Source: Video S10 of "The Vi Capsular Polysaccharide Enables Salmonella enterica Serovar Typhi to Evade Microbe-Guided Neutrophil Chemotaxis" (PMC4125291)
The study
The authors bring bacteria close to single neutrophils held on a micropipette and film how the cells behave, to test the roles of the Vi capsule of Salmonella Typhi and of serum complement.

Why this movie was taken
It is one of a set combining neutrophils and serum from different mice. Here the neutrophil comes from a C3-deficient mouse (C57BL/6 background) and the serum from wild-type C57BL/6 mice, so functional C3 is in the medium but not supplied by the cell. The bacteria are the non-capsulated ΔtviB-vexE mutant of S. Typhi, agglutinated into a small clump and held on a second micropipette. Grey-scale video, single view, no fluorescent marker. Pipette inner diameter is 2-3 µm; no scale bar. Printed at top left: date, clock time, a running counter (seconds) and a pressure in cm H2O. The clock runs from 20:09:45 to 20:23:39, about 14 min in 190 frames (about 4.4 s apart on average; spacing may be uneven). At the end the neutrophil is released from its pipette by relieving the suction.

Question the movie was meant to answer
Does a neutrophil from a C3-deficient mouse, in serum containing C3, respond to the nearby bacteria, and if so when and where on the cell?

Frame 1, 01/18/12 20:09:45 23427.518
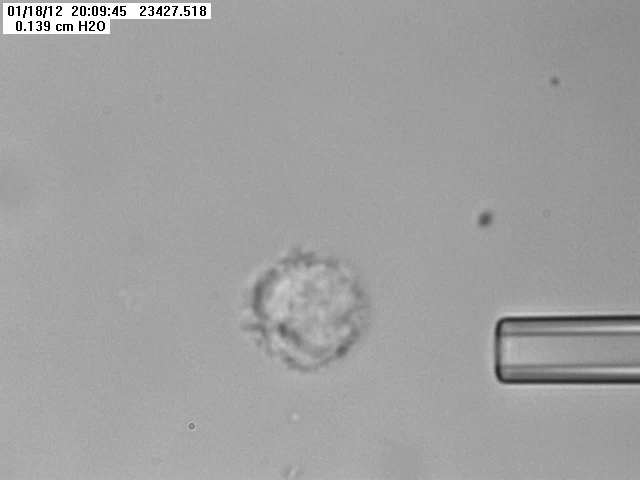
The system is a chemotactic circuit of one mouse neutrophil, the surrounding serum and, soon, a clump of *S.* Typhi. In other work, C3 activated on a bacterial surface is cleaved into C3b, which coats the bacterium and helps form C5 convertase. The C5a this releases diffuses away, and neutrophils sense it through G-protein-coupled receptors that drive actin polymerisation on the side nearest the source, pushing out a pseudopod before any contact. Vi capsule is thought to limit C3 deposition, and these bacteria lack it. Because this neutrophil cannot make C3 but the serum contains it, the experiment asks whether fluid-phase C3 is enough to generate the signal. Bacterial formyl peptides could also attract the cell, so one movie cannot single out complement.

For now the neutrophil looks unpolarised: it is roughly spherical, with a granular interior and small folds and ruffles around its whole edge. Such folds are known to store spare membrane for later spreading, though some may reflect mild activation from handling. No side has a dominant pseudopod. The cell is still free, the only visible pipette stands empty beside it, and no identifiable bacterial clump is nearby, so this is the pre-stimulus baseline.

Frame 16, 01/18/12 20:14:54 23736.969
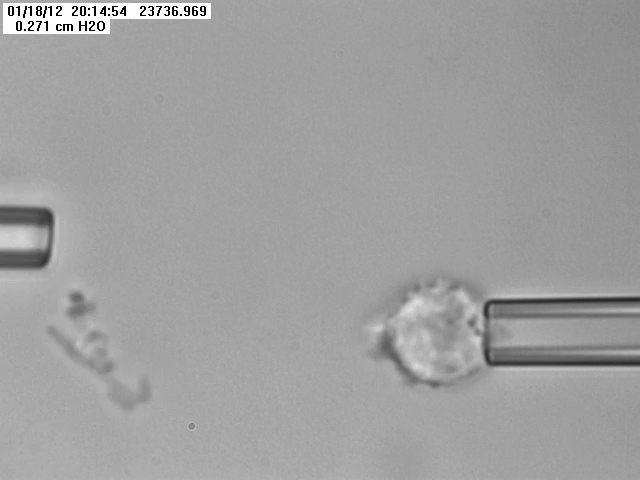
The neutrophil appears to be starting a directional response without touching the bacteria. Over about five minutes, mostly unrecorded, it was caught on its pipette by gentle suction, and a loose clump of rod-shaped bacteria arrived. At first its folds remain spread around the edge, with some ruffling on the underside. By 20:14:36 a small point rises on the side facing the general direction of the clump; it persists and by 20:14:54 is a broader tuft, while the rest of the cell stays round.

A bump lasting some 18 s and growing probably reflects local actin polymerisation behind a diffusible cue such as C5a, with the serum as the likely source of C3. The clump passes the cell at a little under one cell diameter around 20:14:24-20:14:27, about 10 s before the point appears, then drifts off to roughly two cell diameters or more. The cell may therefore be answering that closer pass; in similar assays recognition reaches only about 1-2 cell diameters (PMC5445147). The gap never closes, so contact cannot explain the bump.

The evidence is still weak: the clump is not yet held and is shifting with handling and flow, which would blur any gradient. Spontaneous ruffling, formyl peptides or a bias from being held at the opposite pole remain possible.

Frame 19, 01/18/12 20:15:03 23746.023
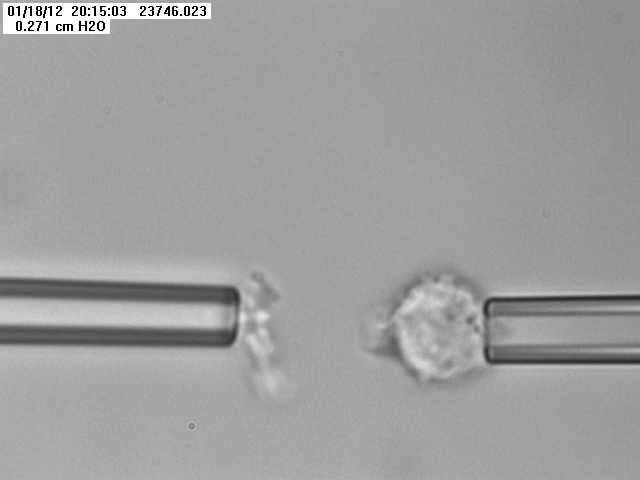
The neutrophil is sustaining its early protrusion rather than retracting it, and turning the tuft into a small pseudopod. Over these 9 s the protrusion widens into a pale, apparently granule-free lobe on the side facing the bacteria, but barely lengthens, while the rest of the cell stays round. Neutrophil pseudopods are known to be filled with branched actin that excludes granules, so this look probably means continuing local polymerisation.

The bacterial clump is moved in, drifts back, then ends against the mouth of its pipette, slightly less than one cell diameter from the lobe. The gap remains clear, so the response is still contact-free. The lobe's persistence through these shifts, now about 27 s after it first appeared, makes a transient ruffle less likely. It fits a diffusible cue such as C5a made from serum C3, but formyl peptides remain possible. Because the lobe also lies opposite the holding pipette, moving the bacteria to another side would be the real test of direction.

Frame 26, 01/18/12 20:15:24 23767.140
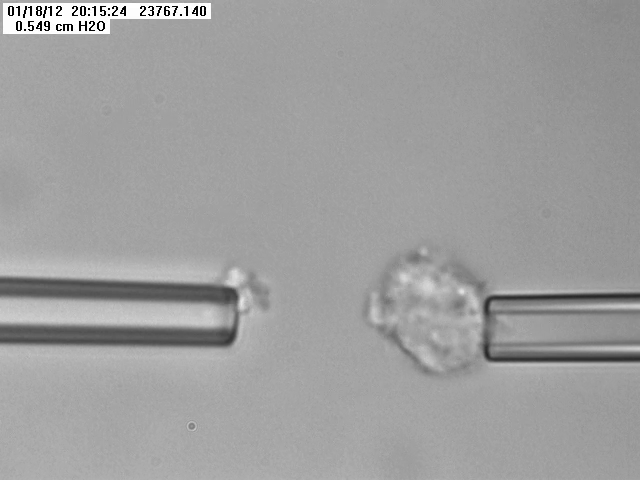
The neutrophil is spreading its response from one small lobe into a broader reshaping of the cell. The lobe first fills into a smooth, rounded bulge, by 20:15:15. Its tip then barely advances, while the granular body bulges up beside and behind it, leaving only a thin rim by 20:15:24. The opposite flank straightens, so the cell is no longer round. Probably actin is now pushing over a wider front, drawing on membrane folds, as cytoplasm follows.

Meanwhile suction gathers the bacteria into a compact clump at the upper lip of their pipette, about one cell diameter away. The lobe and the new bulge shift to that same side, which fits a cell following a diffusible cue such as C5a. However, the cell may also have rolled on its holder, and its focus changes, so this is not yet proof of steering. The recorded pressure rises only in the last few seconds, too late to have started the reshaping.

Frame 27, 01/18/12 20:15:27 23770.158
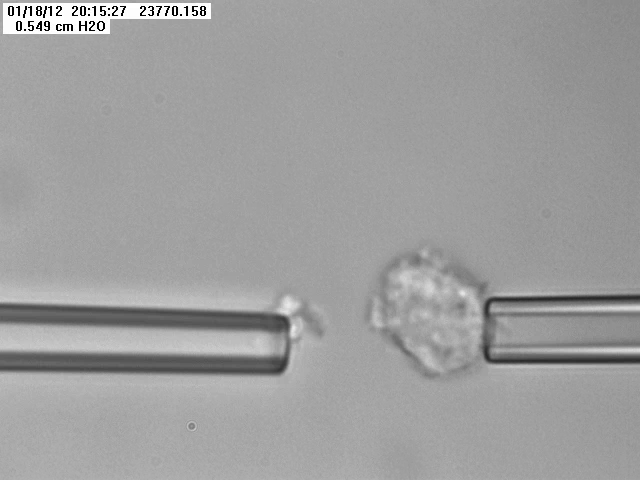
The neutrophil has not visibly responded in these 3 s, but its stimulus has changed. The operator has brought the bacteria nearer, roughly halving the gap to a little under half a cell diameter, and has lowered the clump to about the level of the small lobe. The cell keeps its thin rim, the granular bulge beside it and the straightened flank, with no clear new extension, and there is still no contact.

A molecule the size of C5a should cross a gap this short, a few micrometres, in well under a second. The cell is therefore probably already sensing a higher concentration and a steeper gradient, whether of C5a made from serum C3 or of formyl peptides. Actin-driven protrusion takes longer to become visible: human neutrophils offered yeast particles took from about 6 s to several minutes (PMC5445147). The lack of change so far therefore does not argue against sensing.

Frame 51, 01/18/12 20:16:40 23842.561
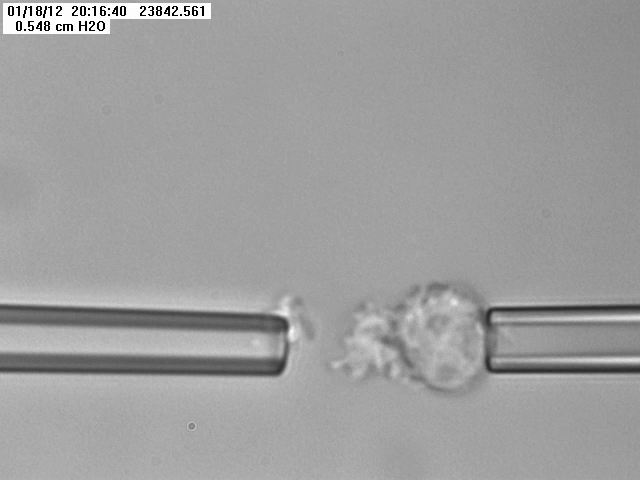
The neutrophil has polarised strongly, pushing a large ruffled pseudopod toward the bacteria without touching them. Within about 13 s of the clump being moved closer, folds and spikes multiply on the facing side. The front advances most in the first 50 s and then slows, while still churning; its net gain is about 0.4 of a cell diameter. It nears the clump, although its pointed tip now lies beside the bacteria, toward the pipette mouth, so aiming is not exact.

Ruffles at first spread over the upper flank, but by 20:16:28 that flank is smoother and protrusion is concentrated at the front. The body then rounds up behind a narrowed neck. Probably branched actin drives the front, while cortical actomyosin tension rounds the rear, as in other polarised neutrophils.

The response fits C5a made with serum C3, which would mean that the cell need not supply C3 itself. In similar assays with human neutrophils, protrusion toward bacteria always required serum, which argues against formyl peptides as the main cue (PMC5445147), but this movie alone does not exclude them. Nor does it yet exclude the bias from being held at the opposite pole.

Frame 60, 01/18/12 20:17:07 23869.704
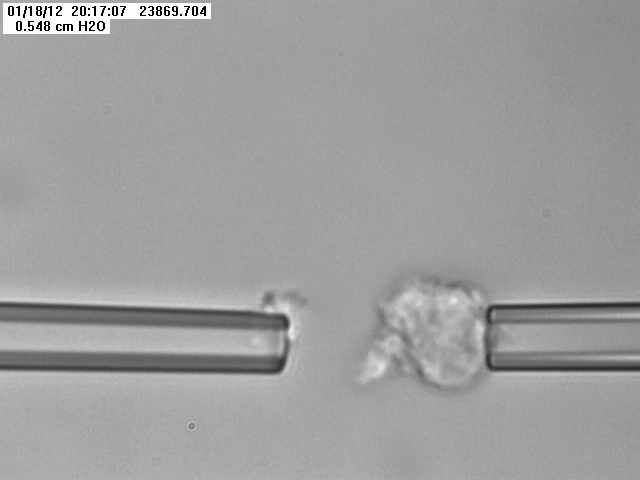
The neutrophil appears to be redistributing its protrusive activity, from its first pseudopod to the flank now nearer the bacteria. By 20:16:52 the clump has slipped from the mouth of its pipette onto the upper outer edge, so the source has moved off the pseudopod's axis and the gap has widened. The pseudopod narrows and tilts away from the clump, holds its length until about 20:16:58, then shortens. From then on, the ruffled upper flank swells into a broad granular shoulder on the clump's side.

Such switching is known in neutrophils, where competing fronts share limited actin regulators and membrane. Here, local C5a or formyl peptide probably favours the shoulder, while actin turnover and contraction withdraw the old front.

The new front lies off the holder's axis, which weakens the opposite-pole bias. Pressure stays steady. However, the cell could have rolled, swinging both structures together, although rolling alone would not readily explain one shrinking as the other swells. There is still no contact.

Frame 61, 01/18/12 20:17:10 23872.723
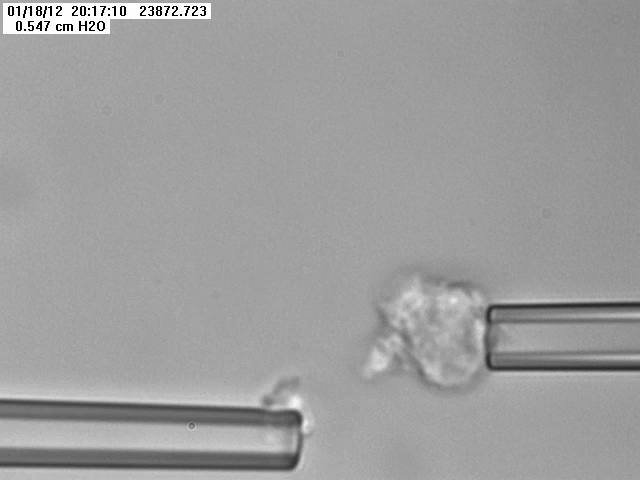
The neutrophil has not yet reoriented, but its stimulus has been moved to the opposite flank. The operator has lowered the bacteria by about one cell diameter, so the clump now lies closer to the old, shrinking pseudopod than to the shoulder that had been facing it. Over these 3 s the pseudopod shortens slightly more and the shoulder keeps its ruffled, slightly more peaked outline, so the cell is still carrying out its earlier redistribution. There is no contact, and pressure is unchanged.

A new gradient of C5a or formyl peptide should form across a gap this small within about a second, although the pipette's movement also stirs the serum. The lag therefore probably lies in the cell, where existing actin networks must be dismantled and new ones built.

This is a useful reversal test: steering predicts that the shoulder will subside and protrusion will resume on the lower flank. Regrowth of the old pseudopod alone would be weaker evidence, because residual polarity could favour that site.

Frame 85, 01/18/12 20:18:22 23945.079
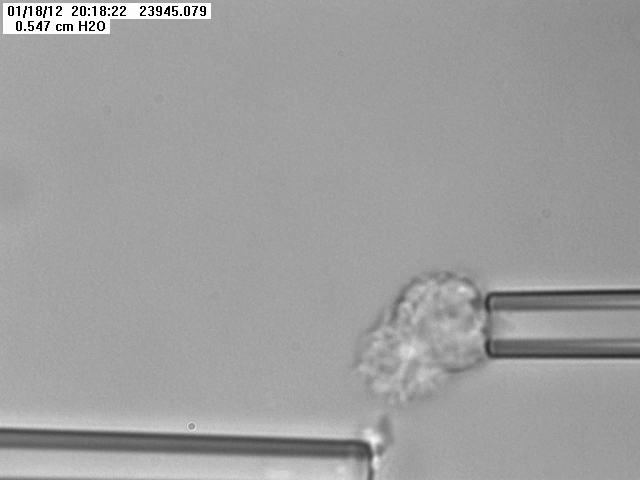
The neutrophil has passed the reversal test: it dismantles both old fronts, then builds a new one toward the relocated bacteria. The clump is carried beneath the cell's lower flank by 20:17:13 and stays there. Even so, the upper shoulder first becomes more peaked while the old pseudopod shrinks to a nub, probably because its existing actin network briefly outlasts the change of signal. By 20:17:46 both are gone and the cell is nearly round, with the first ruffles already on the lower front. These become small spikes by 20:17:58 and a ruffled lobe by 20:18:10, and grow into a broad granular pseudopod that almost reaches the clump, with a narrow gap remaining.

Reorientation thus takes about 35-50 s, mostly spent on withdrawal, with withdrawal and new assembly overlapping slightly. Human neutrophils challenged with complement-activating targets behave alike, retracting the old pseudopod and growing a new one toward a target moved in a wide arc (PMC5445147). Passing through a nearly round state makes rolling or simple regrowth of the old pseudopod unlikely, and the off-axis front weakens holder bias as a cause. The cell is probably reading a diffusible gradient. C5a from serum C3 fits, but steering alone cannot exclude formyl peptides.

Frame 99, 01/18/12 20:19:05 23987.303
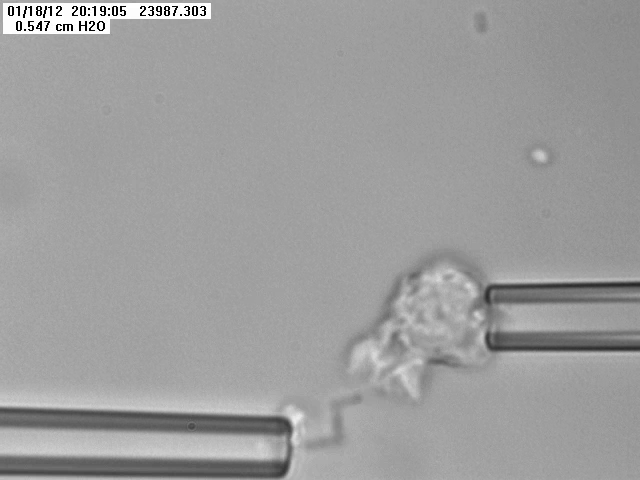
The neutrophil brings its new pseudopod into probable first contact with the bacteria, but does not visibly capture them. The pseudopod lengthens little but is remodelled: the granular lobe of 20:18:22 narrows into pale folds and spikes by 20:18:43, while the body rounds up behind a neck. Probably actin-rich sheets are forming at the front as cortical tension gathers granular cytoplasm into the body. From about 20:18:43 to 20:18:59 a rod at the edge of the clump meets the base of one fold with no resolvable gap, helped by a small pipette movement. Overlap in projection could still hide a space.

By 20:19:05 the operator has pulled the clump back, and an angular chain of rods trails from it toward the pseudopod. The chain's free end stops slightly short of the membrane and the chain is bent rather than taut. Loosely agglutinated bacteria would trail like this through fluid drag alone, so a hold through C3b or iC3b and CR1 or CR3 is possible but not shown. The pseudopod has not retracted and no engulfment is visible.

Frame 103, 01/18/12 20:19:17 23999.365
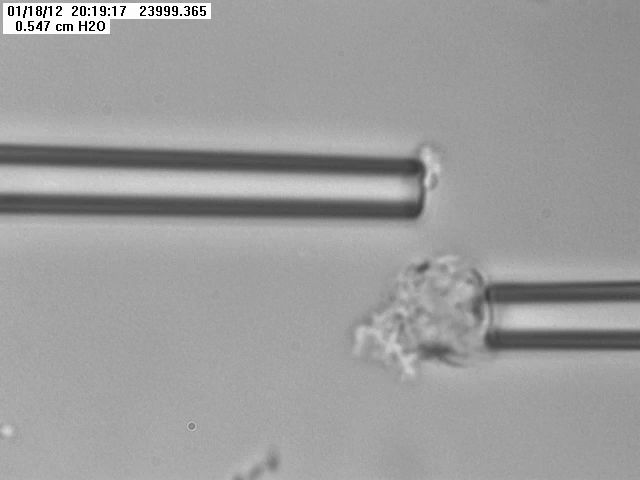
The neutrophil begins to give up its lower front after a second reversal of the stimulus, but has not yet built a new one. Between 20:19:08 and 20:19:14 the operator swings the clump round to the opposite side, until it sits above the upper flank, less than one cell diameter away. The lower pseudopod still points to where the bacteria were, but its lobe and spike draw in slightly and steadily, leaving thinner folds. Actin turnover and cortical contraction are probably withdrawing it now that the local C5a or formyl-peptide signal has fallen. No clear protrusion has formed on the upper flank; the sharper folds in the last frame coincide with a focus change. This lag fits the 35-50 s of the first reversal.

The chain of rods has come away from the clump and drifts freely, without pulling the pseudopod, so any contact left no firm hold on them. The loose rods may still leave a weak competing signal below.

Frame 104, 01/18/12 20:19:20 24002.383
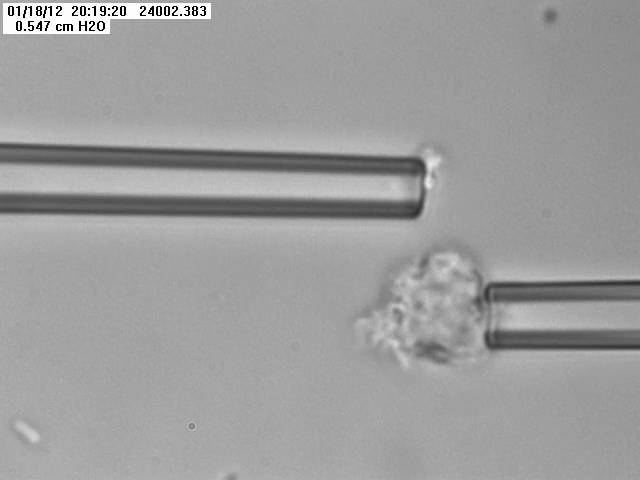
The neutrophil is still withdrawing its lower front and has not clearly committed to a new one facing the bacteria. Over these 3 s the spike and ragged folds of the old pseudopod draw in a little further, while the granular body looks rounder. This continues the slow retraction, probably by actin disassembly and cortical contraction. The upper flank nearest the clump looks slightly fuller, which could be the first sign of protrusion there. However, the focus shifts again between the two frames and the bulge is small, so it needs to persist before it counts as a response.

The clump stays less than one cell diameter from that flank and pressure is unchanged, so the cue is now steady. The loose chain of rods has drifted almost out of view, so any competing signal from below should be fading. Only about 12 s have passed since the clump was moved, well short of the earlier 35-50 s reorientation, so the absence of a clear new front does not yet argue against sensing.

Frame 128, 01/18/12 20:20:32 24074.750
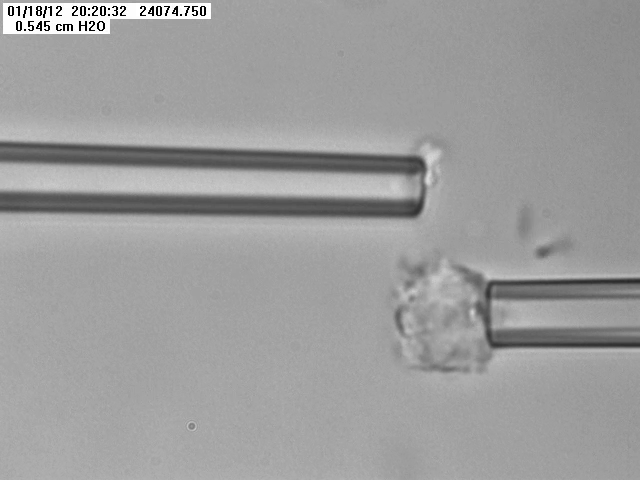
The neutrophil turns its protrusive activity toward the bacteria's new side but does not sustain a front there. The lower pseudopod shortens as ruffling sweeps up along the free side, and by 20:19:44, about 35 s after the clump was moved, this becomes a pale, granule-poor tuft on the upper part. Meanwhile the lower flank turns smooth and bulges beside the holding pipette, opposite the tuft, probably a contracted rear. The timing matches the first reversal, but here the front seems to slide round rather than vanish and reform, and rolling could contribute. The tuft points obliquely, toward the pipette mouth rather than straight at the clump. It shrinks to a nub by 20:20:08, leaving a compact, blocky, finely ruffled cell. The blurred fringe and small peak on the upper side at the end could be renewed protrusion, but need to persist.

Probably the new gradient of C5a or formyl peptide started actin assembly but was too weak to stabilise it: the clump is smaller and still about two-thirds of a cell diameter away. Receptor desensitisation is possible, though similar assays saw no loss of vigour while a target stayed close (PMC5445147). From about 20:20:05 to 20:20:14 a stray rod overlaps the cell's upper edge near the holder, turning between frames, then drifts clear, so it was not captured.

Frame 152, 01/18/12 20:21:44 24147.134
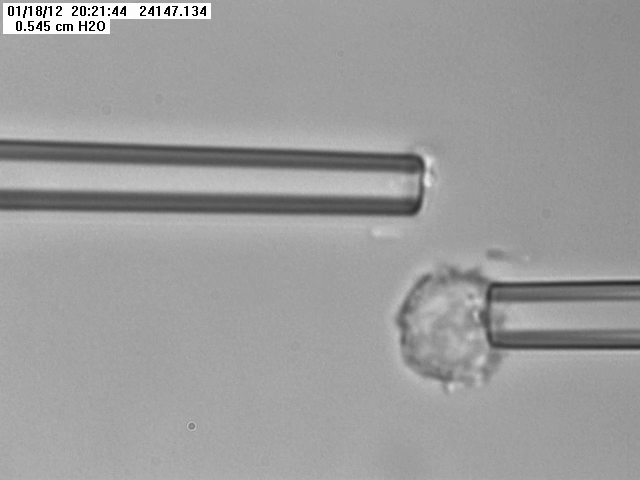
The neutrophil makes a second weak attempt to face the bacteria, then gives up its polarity and becomes almost round. The fringe seen at 20:20:32 proves to be real protrusion: ragged folds on the upper flank persist, standing out most clearly around 20:20:44-20:20:56 as a tuft facing the clump more directly than the earlier one. They shrink from 20:21:08, and by 20:21:44 only short ruffles remain around much of the edge, much as at baseline.

Actin assembly is probably falling back to a dispersed, low level while cortical tension rounds the cell. The clump has not been moved, so its position does not explain the loss. A stray rod swings in at 20:20:44 and hangs from the lower lip of the pipette until about 20:21:35, at its closest only about a fifth of a cell diameter above the tuft. The folds were there before it came and fade while it is still there, so this rod did not sustain a front. In earlier work with human neutrophils, single trapped bacteria were not recognised without contact, however close, whereas clusters were (PMC5445147). The small clump, at roughly 0.7-0.8 of a cell diameter, may likewise release too little C5a or formyl peptide; receptor desensitisation or local complement depletion are alternatives.

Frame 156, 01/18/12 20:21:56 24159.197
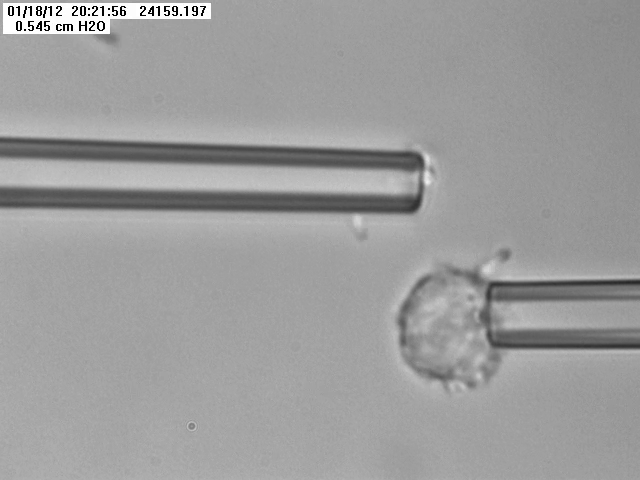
The neutrophil stays essentially unpolarised over these 12 s. Its body remains round and granular, its ruffles are short or slightly lower, and no front forms toward the few bacteria still held. With those bacteria and the pressure unchanged, this supports the view that the remaining cue is too weak, or the cell too desensitised, to sustain a front.

The new element is a stray bacterium, or short chain, beside the upper flank near the holding pipette. It turns repeatedly between frames, so it is free until at least 20:21:53; Brownian motion could explain this, though swimming is possible. By 20:21:56 one end appears to meet the cell edge. The resulting projection is the bacterium, not a new pseudopod: it has the same rod shape and was separate 3 s earlier.

If the contact is real, C3b or iC3b from the serum could let CR1 or CR3 hold it, but overlap in projection is possible. Adhesion would require it to stop tumbling and stay; no phagocytic cup is visible yet.

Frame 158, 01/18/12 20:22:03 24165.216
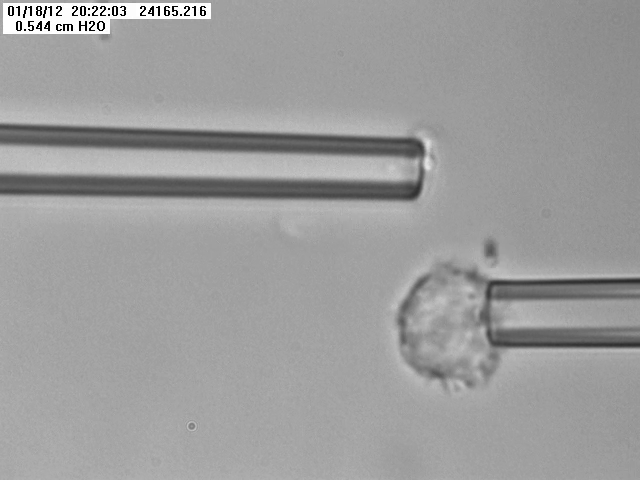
The neutrophil stays quiescent over these 6 s and does not capture the stray bacterium beside it. The rod that seemed to meet the cell edge swings more upright by 20:22:00, and by 20:22:03 a clear gap separates it from the membrane. The earlier apparent contact was therefore either overlap in projection or a touch too brief and weak to hold. Even if C3b or iC3b from the serum coats this rod, CR1 or CR3 did not visibly engage it. Capture probably needs a longer or better-aligned contact than a tumbling rod gives, and no membrane reaches out to prolong it.

The cell body remains round with short, dispersed ruffles, at steady pressure. The few held bacteria have been raised slightly, to about one cell diameter away, and another loose rod beneath their pipette drifts away and out of focus. Both changes should weaken any C5a or formyl-peptide cue slightly, but the cell had already lost its polarity, so they cannot explain that loss.

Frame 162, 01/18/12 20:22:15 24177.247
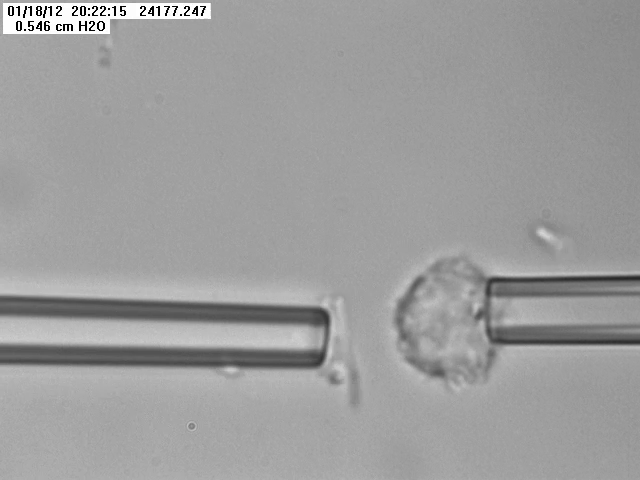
The neutrophil has not yet responded to a strong change in its stimulus. The operator lowers the remaining bacteria past its free side; they come off the pipette, float free at 20:22:12, and are back at its mouth by 20:22:15, probably drawn there by suction. They now lie a little under half a cell diameter away, down from about one. The cell stays round and granular with short ruffles at steady pressure, and its slight upward shift is shared by its holder.

The bacteria now spread out as a loose chain of rods, so the "few bacteria" of earlier notes were probably undercounted while bunched together.

This helps separate the explanations for the lost polarity. If distance left the C5a or formyl-peptide cue too weak, a front should form on the facing side within tens of seconds; continued silence would favour desensitisation, though depleted complement would also fit. The first stray rod drifts away beyond the holder, confirming that it was not captured.

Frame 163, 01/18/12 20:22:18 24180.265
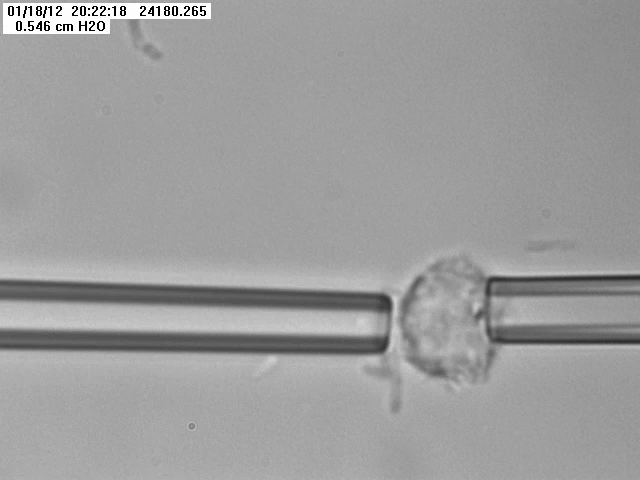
The neutrophil has not visibly responded in these 3 s, but the operator has driven the bacteria almost onto it. The pipette mouth now lies about a tenth of a cell diameter from the facing edge, with a thin pale sliver, possibly a bacterium, in the gap. Other rods hang out of focus below the mouth, near the lower flank. Contact is possible but unproven, and no membrane reaches around any rod.

The facing edge sits slightly nearer the fixed holder and looks a little flatter. The cell probably yielded passively to a rod or to serum displaced by the advancing pipette, rather than actively retracting, because its ruffles are unchanged.

C5a or formyl peptide should now reach the membrane at higher concentration, and any C3b or iC3b on the rods could engage CR1 or CR3. Continued silence would favour desensitisation or depleted complement over distance. However, touch could itself trigger protrusion, so a front starting now would be weaker evidence for remote sensing.

